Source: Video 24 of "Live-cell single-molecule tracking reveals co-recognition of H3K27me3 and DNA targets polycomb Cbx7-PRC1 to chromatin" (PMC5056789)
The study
The authors track single molecules of Polycomb Cbx proteins in living mouse embryonic stem (mES) cells, to study how these proteins are targeted to chromatin. They compare cell lines and mutant proteins.

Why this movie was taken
It is one of a set comparing intact Cbx7 with altered versions. Wild-type (PGK12.1) mES cells stably express HaloTag-Cbx7 F11A, a point mutation in the chromodomain reported earlier to disrupt its binding to the histone mark H3K27me3. Expression is at basal level, without doxycycline. The HaloTag is labelled with the fluorescent dye JF549 (shown in green), sparsely enough to see individual molecules as spots. There is no separate DNA or nuclear marker. Single panel, inclined-light (HILO) illumination, 30 ms per frame without gaps; 500 frames, clock 0 to 14970 ms. Scale bar 2 µm. This is the fast-imaging series used to measure diffusion, not the time-lapse series used for residence times.

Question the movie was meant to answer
How do individual Cbx7 F11A molecules move in the living cell, and what share of them is stationary, slowly moving or freely diffusing?

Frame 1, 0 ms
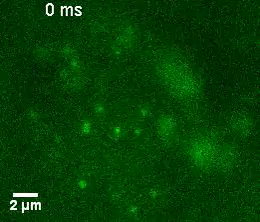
Cbx7 is the main Cbx subunit of canonical PRC1 in mouse ES cells, where this complex helps keep developmental genes silent. From other work, PRC2 deposits H3K27me3 and the Cbx7 chromodomain docks on it through an aromatic cage. An AT-hook-like motif lies beside the chromodomain (PMC2784810) and binds DNA together with it (PMC5621756), while a separate C-terminal box joins Cbx7 to RING1B. F11A damages the cage, so the experiment asks how much chromatin capture survives without reading the mark. Bound molecules should jitter with chromatin, free ones should cross a micron or so within a few frames, and slow ones may be repeatedly sampling nonspecific sites. The parental cells have their own Cbx7, so the mutant probably shares RING1B and chromatin with intact protein.

Here a handful of labelled Cbx7-F11A molecules appear as compact spots, several clustered near mid-field and one bright one lower down. Each moved little during the 30 ms exposure, which fits chromatin-bound or slow molecules, but one frame cannot show binding or its duration. Fast molecules would smear and be under-represented among such spots. The broad, micron-sized hazes are too large for focused single molecules; they are probably out-of-focus fluorescence, perhaps cytoplasmic dye or autofluorescence. Without a nuclear marker, I can only presume that the spots lie within a nucleus.

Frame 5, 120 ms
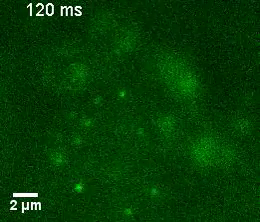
The Cbx7-F11A molecules are already splitting into different kinds of motion, so losing the aromatic cage has not left every molecule freely diffusing. One molecule in the mid-field cluster held its place from 0 to 90 ms, as expected for chromatin-bound protein, and was gone by 120 ms; it may have bleached, been released or left the focal plane. Another near the bottom stayed within about 0.2 µm throughout, while the bright one to its left wandered a few tenths of a micron, which suggests loose or repeated contact. A nearby molecule apparently travelled some 2 µm toward the upper cluster in uneven steps, consistent with diffusion, if those spots are one molecule. RING1B and the AT-hook-like motif could supply the remaining attachment, but motion alone cannot say which.

The upper-left haze reshapes frame by frame, so it may include defocused mobile molecules, whereas the right-hand hazes stay put.

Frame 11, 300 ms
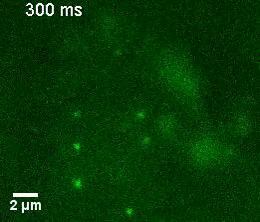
Some Cbx7-F11A molecules hold one site for hundreds of milliseconds while others pass through, so losing the aromatic cage has not abolished stable-looking association. The lowest molecule has now stayed within about 0.25 µm for 300 ms, which fits protein riding on chromatin. A molecule beside the middle-right haze appears by 180 ms and holds through 300 ms, which could be a new capture or an already bound molecule entering focus. Its partner on the left side is similarly confined from 150 ms.

Other contacts look looser: the bright lower-left molecule dims at 270 ms and recovers at 300 ms about 0.4 µm away, probably through motion across the focal plane or blinking. One lower molecule stays put until it fades at 210 ms, so bleaching and release remain indistinguishable.

The shifting upper-left haze has largely dispersed, strengthening the case for mobile, defocused molecules there; the right-hand hazes persist, favouring background fluorescence.

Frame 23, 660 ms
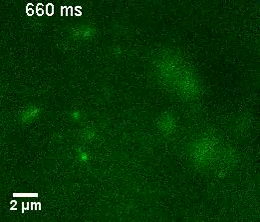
Cbx7-F11A keeps exchanging between confined and mobile states, and only some contacts last. The molecule at left-centre stays within about 0.3 µm from 300 to 660 ms, extending its earlier confinement to roughly half a second, as expected for chromatin-bound protein. The lowest molecule drifts about 0.3 µm at 480 ms and is gone by 660 ms. The two molecules near the mid-field haze vanish by 480 ms, one after shifting nearly 1 µm, so its hold was probably already lost; bleaching or focus loss could explain the other.

Molecules also meet at close range. At 480 ms a second one appears about 0.9 µm from the mid-left site and keeps to within about 0.1 µm of its own place through 660 ms, so it looks captured. The first closes to roughly half a micron by 600 ms and is then lost. They may share a chromatin neighbourhood, but proximity in projection does not show binding to each other. Below them, another pair is resolved at 420 ms and both are gone by 540 ms.

At far left, two further molecules lie about 0.6 µm apart at 630 ms and merge into one elongated spot at 660 ms, so that shape marks neighbours rather than one fast molecule. The upper-left streak is broad and dim, more like defocused protein.

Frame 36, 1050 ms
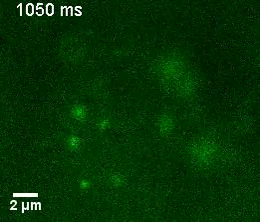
Cbx7-F11A still shows two sharply different behaviours. The long-lived left-centre molecule stays within roughly 0.4 µm through 1050 ms, suggesting nearly a second of confinement, although it fades and smears at 780 ms and a neighbour lies close enough to be mistaken for it. A fainter molecule at upper left appears by 720 ms, holds within about 0.2 µm through 990 ms and is gone at 1050 ms. It looks chromatin-bound, but its loss could be release, bleaching or defocus. Another faint one arrives low in the field at 960 ms and has moved less than 0.1 µm by 1050 ms.

The lower-left molecule instead blurs and dims by 930 ms. A sharp spot then appears about 1 µm away at 990 ms and another about 0.7 µm further on at 1050 ms, as if a loosely held molecule had come free, if these are one molecule. Other molecules appear only briefly lower in the field, consistent with diffusion through the focal plane.

The far-left pair stays side by side until about 900 ms while drifting by up to a micron, too mobile for steady attachment, and both have gone by 1050 ms.

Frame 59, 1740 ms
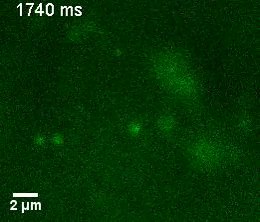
Most of the Cbx7-F11A molecules in focus turn over during this interval, so the confined ones at any moment are only part of a moving pool. The left-side group seen at 1050 ms has broken up by 1170 ms, including the long-lived left-centre molecule. A broad blur near the group suggests that at least one molecule left the focal plane rather than bleaching.

Two molecules hold on longer. One low in the field stays within about 0.1 µm until 1290 ms. A very dim one at upper centre has kept its place to within about 0.2 µm since the first frame, now more than 1.7 s. Both fit chromatin attachment, though the dim one could be stuck dye.

Others look intermediate. A molecule by the mid-right haze moves in steps of roughly 0.2-0.3 µm per 30 ms from 1500 to 1740 ms while staying in focus. One at far left keeps within about 0.2 µm from 1290 to 1470 ms, then shifts about 1 µm by 1500 ms, if it is the same molecule. It wanders a few tenths of a micron per frame until 1680 ms, and at 1710 and 1740 ms a spot sits still within about 0.1 µm nearby, perhaps a new capture. Such motion would fit brief, repeated chromatin contacts, or Cbx7 diffusing within a large PRC1 complex.

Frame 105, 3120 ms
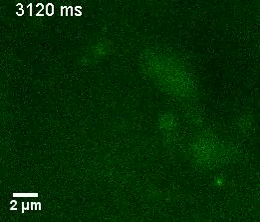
Cbx7-F11A is mostly mobile here, but two molecules are tightly held and one of them is seen arriving. A bright molecule appears near the right-hand haze at 2760 ms, moves about 0.9 µm in 90 ms, then locks within about 0.1 µm from 2850 to 3120 ms. Diffusion followed by an abrupt stop is what chromatin capture should look like, and it happens without a working aromatic cage. The far-left molecule does the same for longer, staying within about 0.1 µm from 1710 to 1950 ms. It is gone at 1980 ms, when only a second molecule, already visible 1.3 µm away at 1950 ms, remains.

At least six other spots seen at 2880 ms have left their positions by 3120 ms. Several of these had appeared only since 2670 ms; bleaching cannot add spots, so labelled protein was probably moving into and out of the focal plane, although some losses may still be bleaching. The mid-right molecule keeps wandering in steps of about a quarter micron until it is lost near 2000 ms, as in repeated weak contacts or travel within a large complex. The central haze stays put, so stage drift is unlikely.

The dim upper-centre molecule disappears between 1800 and 1830 ms without moving first, as a single dye does when it bleaches, so bound protein and stuck dye both remain possible.

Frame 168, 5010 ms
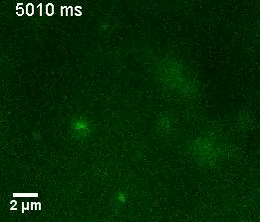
Cbx7-F11A moves by stops and starts here, and few molecules stay captured. The molecule below the right-hand haze has left its site at 3150 ms, through release, bleaching or loss of focus. Low in the field, a molecule stays within about 0.1 µm from 3330 to 3450 ms, then moves and blurs. A spot about 1.1 µm away pauses within about 0.25 µm from 3660 to 3780 ms before moving again. If these are one molecule, it alternates between short contacts and diffusion, rather than being freely mobile throughout.

New labelled molecules keep arriving, partly from above or below the focal plane. At left, a broad blur at 4680 ms contracts step by step into a bright compact spot by 4920 ms, so a defocused molecule has come into focus. The sharp spot beside it at 4680 ms is a different molecule, which blurs as the first sharpens. By 5010 ms the bright one has a core and halo, perhaps from overlap with a neighbour.

A very dim spot near the top keeps its place to within about 0.2 µm through the whole interval, nearly 2 s. It is the best candidate for a bound molecule, though stuck dye would look alike. The right-hand hazes stay put but fade, as expected for bleaching background.

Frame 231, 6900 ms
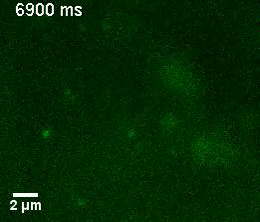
Two Cbx7-F11A molecules show capture and diffusion side by side. At far left, a molecule appears at 5700 ms and is held within about 0.25 µm until 6120 ms, and within about 0.1 µm for the last 0.25 s of that. It steps about 0.3 µm at 6150 ms, stays near the new place until 6240 ms and then dims. A hold this long fits chromatin attachment without a working aromatic cage, and the short step could be chromatin motion or a hop to a nearby contact.

The bright left-centre molecule never settles. It moves about 0.4 µm per 30 ms from 5010 ms, roughly 1.5 µm²/s, and blurs from 5700 ms as expected if it also moves in depth. It still remains in a region little wider than a micron for most of a second, so weak contacts or crowding may confine it. Its identity is lost by 5940 ms.

The far-left site stays occupied to 6900 ms, within about half a micron, but other molecules pass or overlap it at 6300-6330 and 6450-6600 ms, so one molecule throughout is not certain. From 6690 ms the spot there is bright again but wanders, as in looser contact.

The very dim spot near the top is still within about 0.3 µm of its place at 6900 ms. That fits stable binding, but also stuck dye or background.

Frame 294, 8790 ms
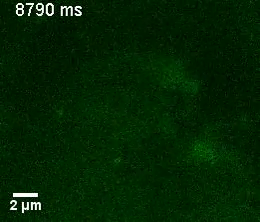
Cbx7-F11A makes its clearest tight contact here, and its end looks like release. A bright molecule appears low in the field at 7350 ms, with nothing there a frame earlier, and holds within about 0.1 µm to 7860 ms, as chromatin-bound protein would. At 7890 ms, still bright, it has moved about 0.6 µm, and by 7920 ms it is gone. Bleaching in place would not move it, so it probably let go and then left focus.

The far-left spot mixes pauses with wandering: it keeps within about 0.2 µm for 0.3 s from 7140 ms and again for 0.15 s from 7710 ms, within a region about a micron wide. A second molecule joins at 7770-7800 ms, the pair is resolved at 7860 ms, and the site is empty by 7980 ms. Another bright molecule crosses it at 8040-8100 ms. Two mid-field molecules side by side at 7080-7200 ms soon leave, more like transit. The dim spot near the top vanishes by 7140 ms after more than 4 s in place.

Only dim spots follow 8130 ms, one drifting through the lower field, probably reflecting cumulative bleaching plus chance, not loss of binding. The mid-right haze stretches and fades and the upper-right one changes outline by 8490 ms, so they are not simply fixed background: moving cytoplasmic structures or defocused mobile molecules may contribute.

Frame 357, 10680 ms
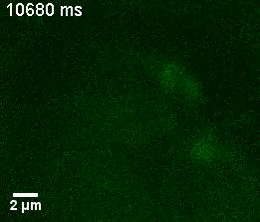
Few labelled Cbx7-F11A molecules are in focus, and those still visible again split between holding and moving. A dim molecule at far left stays within about 0.15 µm, frame after frame, from about 8730 to 9240 ms, half a second that fits chromatin attachment. A second, dimmer one about 2.4 µm from it holds within about 0.2 µm from 8820 to 9030 ms.

The low mid-field molecules behave differently, shifting half a micron or more between many frames to 9390 ms, as expected for diffusion. A spot above them then hovers within a region about a micron wide from 9420 to 9900 ms, blurring at 9660-9750 ms and sharpening again at 9810-9900 ms. If it is one molecule, it moves mainly in depth while weak contacts or crowding keep it nearby. At upper left, a blur at 9660 ms becomes a sharp molecule that moves over a micron between 9750 and 9810 ms and is lost by 9870 ms.

From 10020 to 10470 ms almost no convincing spot is seen, and only isolated single-frame ones follow. Bleaching has thinned the labelled pool, but unbleached molecules may simply lie outside the focal layer, so this says nothing about binding. The right-hand hazes persist in place without focused molecules, which shifts the balance back toward background, perhaps perinuclear cytoplasm, although defocused protein could still contribute.

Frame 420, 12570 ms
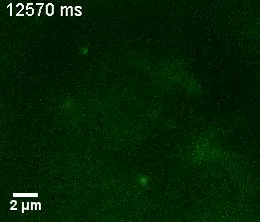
Labelled Cbx7-F11A molecules keep entering the focal plane, so unbleached protein remained outside it during the empty stretch, and one of the newcomers settles. A bright molecule appears at the edge of the upper-right haze by 10950 ms, shifts about half a micron, then keeps within roughly 0.3 µm from 11010 to 11370 ms and is gone at 11400 ms. That is slow enough for attachment to chromatin or to some other slow structure; because it sits on the haze, I cannot be sure it is inside the nucleus.

The others are mobile. At left, one molecule travels more than 1.5 µm between 11520 and 11670 ms, a fainter one moves just under 1 µm nearby, and both have left by 11760 ms. A bright one at left-centre is followed from 12210 to 12540 ms as it covers about 2 µm, sharpening and blurring as it goes, which fits diffusion in three dimensions. A second stays within about half a micron beside it from 12210 to 12360 ms, as in loose contact, before it is lost.

By 12570 ms two more have appeared, near the upper left and low in the field, with no safe link to the earlier ones. Arrivals like these show that the labelled pool is still exchanging through the thin focal layer.

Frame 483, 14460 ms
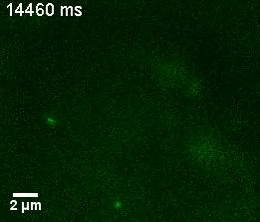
Cbx7-F11A is mostly diffusing at left-centre here, but low in the field one molecule slows and may be captured. At left-centre at least two molecules are present together at 12780-12930 ms and again at 13050-13080 ms. A spot sharpens at 13140-13200 ms, with steps of about 0.5-0.7 µm per 30 ms, and blurs again to about 13380 ms as it moves in depth. Such steps are too large for chromatin jitter. Because several molecules share this region, positions compared over longer intervals would mix them and understate the speed.

A sharp molecule there keeps within about 0.2 µm from 13710 to 13800 ms, a brief pause. Another is followed at left from 13890 to 14460 ms, wandering about 1.7 µm in uneven steps, roughly 1 µm²/s. Repeated weak contacts through the AT-hook-like motif, or travel within a PRC1 complex, could produce such slow motion. The upper-left molecule moves back and forth, blurs into a ring at about 14010 ms, refocuses and is gone by 14250 ms, so it too moves in depth.

The low molecule appears at 14010 ms, shifts about a micron by 14160 ms, then stays within about 0.25 µm from 14220 to 14460 ms. That fits a chromatin contact about a quarter of a second old, though these few molecules cannot give the bound fraction.

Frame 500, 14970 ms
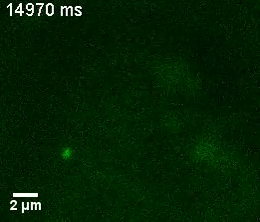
Single Cbx7-F11A molecules change state within half a second, one from fast diffusion to a brief tight hold and back. The left molecule moves by up to 0.9 µm per 30 ms from 14460 to 14640 ms, roughly 3 µm²/s. It then stays within about 0.1 µm from 14670 to 14850 ms, bright and in focus, before moving again by up to half a micron per frame. Simple diffusion even at 1 µm²/s would very rarely give six such small steps in a row, so this pause is probably real, and brief chromatin contact is the likeliest cause, though other immobile structures would look the same. It lasts only about a fifth of a second and occurs without an intact aromatic cage.

The low molecule does the reverse: it stays within about 0.3 µm until 14550 ms, extending its hold to a third of a second, then dims as it shifts about 1 µm by 14640 ms. It keeps moving and is gone after 14820 ms, through bleaching or defocus. Because it moves off while still visible, release is the better reading for the end of the hold.

Both changes fit residual binding that is short-lived, by RING1B, DNA contact or leftover recognition of the mark; motion alone cannot say which. The share of bound molecules needs pooled tracks.

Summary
Cbx7 is the chromatin-reading subunit of canonical PRC1. Its chromodomain normally docks on H3K27me3, and F11A damages that pocket, leaving RING1B and DNA contacts as possible routes to chromatin. Over 15 s, the labelled Cbx7-F11A molecules mixed short tight holds with wandering and fast travel. Most holds lasted 0.15-0.5 s: at left-centre and low in the field within the first 1.3 s, at far left from 1710 to 1950 ms, below the right-hand haze from 2850 to 3120 ms, at far left from 5700 to 6120 ms, low in the field from 7350 to 7860 ms and at left from 8730 to 9240 ms. One molecule was seen arriving by diffusion and stopping (2760-2850 ms), and one left its site while still bright (7890 ms). Two dim spots near the top held for about 1.8 s and more than 4 s, but could be stuck dye. The in-focus population thinned and was nearly absent at 10020-10470 ms, yet molecules entered again from about 10950 ms, so bleaching had not exhausted the pool. At the end one molecule switched from fast motion to a 0.2 s hold and back. The movie shows motion only; chromatin attachment is inferred.

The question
The movie answers this partly. Cbx7-F11A molecules do not all move alike: tight holds within about 0.1-0.2 µm fit chromatin-bound protein, wandering at roughly 0.5-1.5 µm²/s fits slow motion, and steps up to 0.9 µm per 30 ms, roughly 3 µm²/s, fit free diffusion. About 18% of focused detections here belong to holds of 150 ms or more. The same count gives about 43% for intact Cbx7, 57% for H2A, 19% for Cbx7 without its chromodomain and 16% for HaloTag-NLS, in one companion movie each. This suggests that F11A loses much of the stationary state, but one cell per protein is weak evidence. These are not the three shares: fast molecules blur and are undercounted, identities are sometimes uncertain, and free HaloTag also pauses. In other work, losing H3K27me3 made canonical PRC1 bind less often rather than less stably (PMC7873255), a useful precedent.

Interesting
1. Molecules switch state within a track: one at right stopped at 2850 ms, one low in the field left its site at 7890 ms, and the left molecule paused at 14670-14850 ms between fast runs. Chance in simple diffusion is unlikely for the last; brief chromatin contact is the likeliest cause. Confidence is moderate. Test with state-switching models on all 30 ms tracks, against simulated diffusion.

2. Tight holds persist with a damaged aromatic cage. RING1B, DNA contact or leftover H3K27me3 binding could supply them. I am confident in the holds, not in the cause. Test by adding F11A to AT-hook-like or C-terminal box mutations, and by imaging it in cells lacking RING1B or PRC2, with fixed cells and HaloTag alone as controls.

3. The large right-hand hazes stay in the same area for 15 s while dimming, but the middle and upper ones change outline around 8000-8500 ms. Similar lasting hazes appear in the companion HaloTag-NLS movie, so they are probably not specific to Cbx7; cytoplasmic background is the better guess, with moderate confidence. Test with a nuclear marker, focal stacks, and dye-treated cells lacking HaloTag.

